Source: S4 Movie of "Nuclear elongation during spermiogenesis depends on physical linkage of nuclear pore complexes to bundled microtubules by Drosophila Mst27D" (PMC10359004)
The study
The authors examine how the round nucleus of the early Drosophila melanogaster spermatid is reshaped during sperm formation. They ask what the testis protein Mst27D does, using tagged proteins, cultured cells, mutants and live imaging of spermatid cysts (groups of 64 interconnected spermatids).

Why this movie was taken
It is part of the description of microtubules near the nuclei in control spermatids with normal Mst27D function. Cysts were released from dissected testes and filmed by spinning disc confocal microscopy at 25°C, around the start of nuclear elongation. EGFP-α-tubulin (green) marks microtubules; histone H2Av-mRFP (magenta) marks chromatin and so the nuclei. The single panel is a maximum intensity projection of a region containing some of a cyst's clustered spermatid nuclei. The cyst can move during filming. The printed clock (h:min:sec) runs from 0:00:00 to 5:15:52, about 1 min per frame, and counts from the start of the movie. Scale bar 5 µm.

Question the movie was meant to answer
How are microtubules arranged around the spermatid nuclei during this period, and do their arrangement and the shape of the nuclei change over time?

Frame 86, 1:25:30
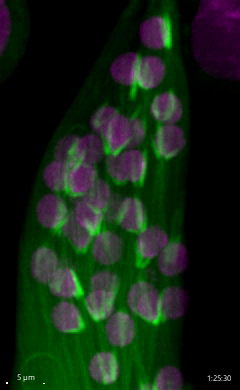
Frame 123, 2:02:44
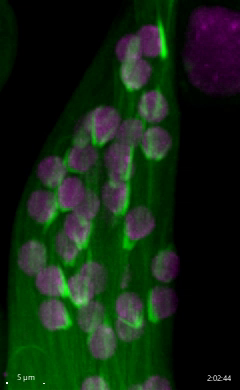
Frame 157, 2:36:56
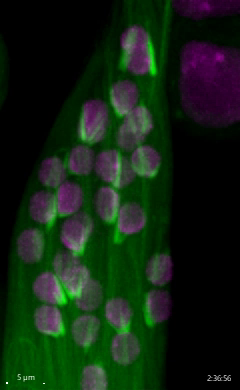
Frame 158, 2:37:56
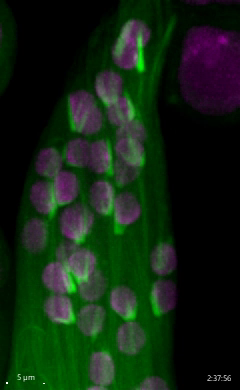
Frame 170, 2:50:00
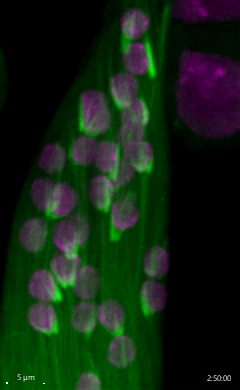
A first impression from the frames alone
Hairpin-like tubulin bundles, including one whose bend advances toward the tip. A thin curved tubulin loop is visible tailward of the nuclei from about 1:25 to 3:00, and from about 4:03 a separate bundle with a rounded hooked end runs tipward along the opposite margin by roughly 6 µm by 4:50 and about 3 µm more by the end. Tail axonemes are expected to run roughly parallel and tailward, so turned-back bundles whose bend leads are not explained by the background. Inference: a growing axoneme may have buckled or folded back in a confined tail, or a microtubule bundle may be bending within a somatic cyst cell.

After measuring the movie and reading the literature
Hairpin-folded tubulin bundles advance toward the heads
In one group of developing fly sperm filmed outside the body, two tubulin bundles, one on each side, fold into bends that creep toward the sperm-head end while nearby nuclei stay roughly put or drift the other way; what the bundles are and what pushes them is untested.

The tests that would identify these bundles (axoneme and cyst-cell markers, a bleached mark, the full z-stack) cannot be run on this file, so the cause remains open. What can be said is that the folds are real and they move.

As a fly spermatid elongates, its axoneme and tail microtubules normally run straight from nucleus to tail. In this single control cyst, two tracked tubulin bundles, one on each margin, bend back with the bend facing the heads, and 2 of 2 advance headward.

The right hook appears in an unguided kymograph from about 2:38 to the end and travels about 19 µm at a mean of 0.13 µm/min. From frame 201, four neighbouring dense complexes move between 0 and 7 µm tailward, so drift does not explain it. Two limbs about 1 µm apart are resolved for part of the time; at other times only a short crook is visible. The early left loop does not stop at 3:00: it narrows and advances about 15 µm by frame 297. It is slow at first, when cyst motion was checked only by eye, and clearly outruns its neighbours later.

The best reading, about even odds, is that tail bundles lengthen faster than the cyst extends and slack collects in folds. The paper's Fig S10B shows looped bundles in another released cyst, though drug-treated, and a study of D. willistoni proposes this growth mismatch for its naturally looped tails. Against it, S3 and S7, the only two movies with enough tail for a fair test, show no advancing fold in sampled stills (0 of 2); S5 and S6 are too tightly cropped. 

The main rival is a somatic cyst cell creeping over the spermatids with curved microtubules at its edge. The tubulin transgene is ubiquitous, the folds hug the margin, and green is higher inside the arch than ahead of it in every box pair measured. That comparison is confounded by the tapering edge, and fixed boxes show no step when the fold passes, but those boxes are affected by cyst motion. The right hook is also fainter at frame 257 than many tail bundles. Sliding without growth is not excluded either.

The source text I read uses the movie for umbrella-like ribs around nuclei and does not mention folds; Fig 7 and S10 were both opened. If the bundles are tails, what is new is the live headward travel of such bends in one D. melanogaster cyst; looping itself is known. Culture may have induced it.

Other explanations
1) Curved microtubules at the advancing edge of a somatic cyst cell, about 30%. For: ubiquitous-promoter tubulin should label somatic cells; both folds hug the margin; smooth nested arches; green inside exceeds green ahead in all 10 box pairs, e.g. left 72.4 vs 68.9, 80.3 vs 70.5, 50.1 vs 31.8, right 41.7 vs 38.1, 45.0 vs 15.8. Against: the cyst edge tapers there, and fixed boxes show no clear step as the fold passes, though the cyst moves, so neither test is decisive. 
2) Existing bundles slid along without growth, about 12%: not separable by position alone. 
3) A misoriented spermatid whose axoneme turns back, about 5%: two folds on opposite margins would need two such cells. 
4) Drift or bulk flow, about 1%: neighbours move zero or tailward from frame 201. 
5) Two crossing bundles seen in projection, about 2%: a single rounded cap persists for over 2 h, but limb crossings further tailward may be projection.
None of these was excluded by a decisive test except drift.

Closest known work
Nearest, opened (passages): PMC8534658, Sperm cyst looping. Same: sperm tails with bends and hairpins inside the cyst from early elongation, attributed to axoneme assembly outpacing cell and cyst elongation. Differs: D. willistoni and relatives, fixed or squashed material; D. melanogaster tails described as straight with only occasional kinks. Left as new: live headward travel of two bends in one released D. melanogaster cyst, with speeds, and only if the bundles are tails. 
PMC7765066 (passages): early spermatid tail and perinuclear bundles, running parallel; no folds in passages read. 
PMC10645079 (passages) and PMC13564941 (passage): reviews; the latter notes bent tails when mitochondrial extension is disrupted. 
PMC2683793, PMC4022466: search openings only, not opened.

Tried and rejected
Two automatic hook trackers failed: one lost the hook, one locked onto a bright dense complex; their hook slopes are discarded. The corridor tracker depends on eye-read anchors; the unguided kymograph is the independent check. Drift rejected for frames 201-315 (right) and 191-297 (left). Nucleus outline for the early loop rejected: red inside 0.3-0.7. Advancing cell front: box pairs favour it, fixed boxes show no step; undecided. Folds in S3 and S7: none found in sampled, background-subtracted stills, not every frame was viewed.

